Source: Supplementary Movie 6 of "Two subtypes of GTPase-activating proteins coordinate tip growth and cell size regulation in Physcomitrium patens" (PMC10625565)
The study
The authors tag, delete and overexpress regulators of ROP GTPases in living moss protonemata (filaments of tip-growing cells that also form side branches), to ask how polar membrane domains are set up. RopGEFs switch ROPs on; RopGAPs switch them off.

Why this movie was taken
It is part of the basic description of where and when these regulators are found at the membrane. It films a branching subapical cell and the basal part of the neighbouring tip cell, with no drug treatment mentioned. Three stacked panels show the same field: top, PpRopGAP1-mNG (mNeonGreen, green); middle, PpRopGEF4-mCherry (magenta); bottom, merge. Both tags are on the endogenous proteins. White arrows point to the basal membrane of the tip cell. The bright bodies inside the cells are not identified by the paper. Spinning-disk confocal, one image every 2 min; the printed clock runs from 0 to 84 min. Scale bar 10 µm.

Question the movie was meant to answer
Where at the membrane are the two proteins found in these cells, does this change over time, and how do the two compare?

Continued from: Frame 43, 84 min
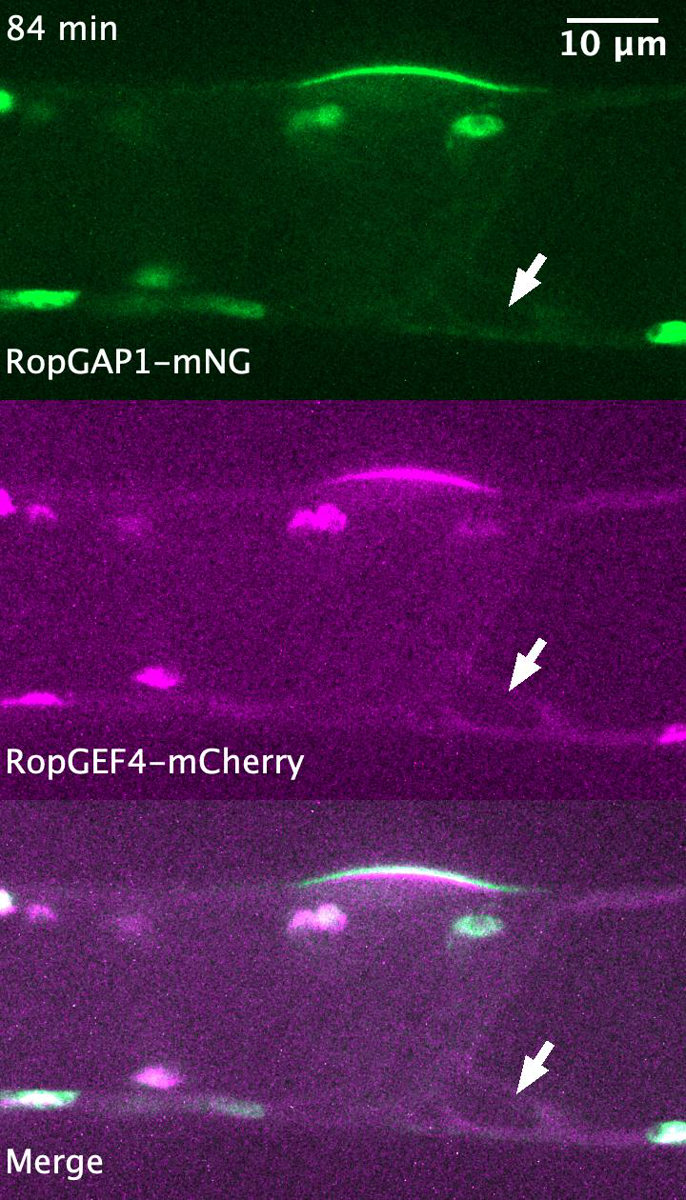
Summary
Moss filament cells mark sites of polarity with membrane domains containing a ROP activator, RopGEF4, and an inactivator, RopGAP1. The subapical cell held such a domain at its branch site from 0 to 84 min: a RopGEF4 cap inside a wider RopGAP1 zone (about 19 and 27 µm at the start), with no more than about 0.3 µm of outgrowth. The tip cell built and dismantled one at its base. RopGEF4 appeared there by 6 min, strengthened at the sharp corner by 12, was most extensive at about 30–38, then contracted steadily and collapsed from 52 to 58 min. RopGAP1 followed slowly: it reached half its peak only at about 33 min, kept rising while RopGEF4 shrank, and peaked at 56–58 min at about six times its starting signal. It began to fall by 60–62, passed half at about 64–66 and was back near its starting level by 78–84. Its line did not broaden as it brightened and the branch site's RopGAP1 stayed nearly constant, so focus and bleaching do not explain this. GEF self-recruitment with delayed, GAP-dependent negative feedback would fit the order, but ROP activity and molecular exchange were not imaged.

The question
The movie answers partly. Location and timing are clear: both proteins occupy the branch-site membrane throughout (0–84 min) and the tip cell's basal corner temporarily. They overlap without matching. RopGAP1 extends beyond RopGEF4 at the branch (0, 40, 84 min) and along the tip cell's side membrane (24–52 min). RopGEF4 gathers first (half-risen by about 10 min, against about 33 for RopGAP1) and leaves first (half-lost at about 56 min, against 64–66). RopGEF4 at the corner and cap is too bright in this display to measure fully, so its exact peak is uncertain. One filament, in one focal plane, cannot show how typical this is, or why the domains differ. The paper's companion movie of another filament (Supplementary Movie 5) shows the basal event is not unique: there ROP4 itself and RopGEF4 accumulate together at the tip cell's basal membrane at about 8–14 min and fade by 18–20 min.

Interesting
RopGAP1 rose while RopGEF4 was still contracting, peaked as it collapsed, and outlasted it by about 10 min. RopGAPs carry a CRIB domain [PMC6322563], a motif that binds GTP-loaded Rho proteins, so RopGAP1 may accumulate on active ROP, switch it off and leave once it runs out; a separate anchor is also possible. Models of pollen-tube polarity likewise balance positive and negative feedback on ROP1 activity [PMC9175011]. I am confident of the order but not its cause; imaging an active-ROP reporter, and removing RopGAP1 or RopGEF4 acutely while following the other, would test this.

The basal RopGEF4 domain narrowed toward the acute corner before collapsing. Corner geometry may favour recruitment, or the domain may be a weak polarity site that lost a competition for GEF with the cell's growing tip. In the companion movie, where the cross wall is nearly perpendicular, the domain moved several micrometres along the side membrane away from the wall instead of compacting at the corner, so corner focusing is not universal and may depend on wall angle. Two cells cannot settle it. Comparing cells with different wall angles, imaging tip and base together, and laser-ablating the tip domain would separate these ideas.

The branch domain persisted for 84 min almost without outgrowth, so regulator accumulation alone may not trigger immediate expansion; wall loosening or secretion could be limiting. I am fairly sure of the observation in this plane, but slow growth could escape notice. Longer three-dimensional imaging with secretion and wall markers would test this.

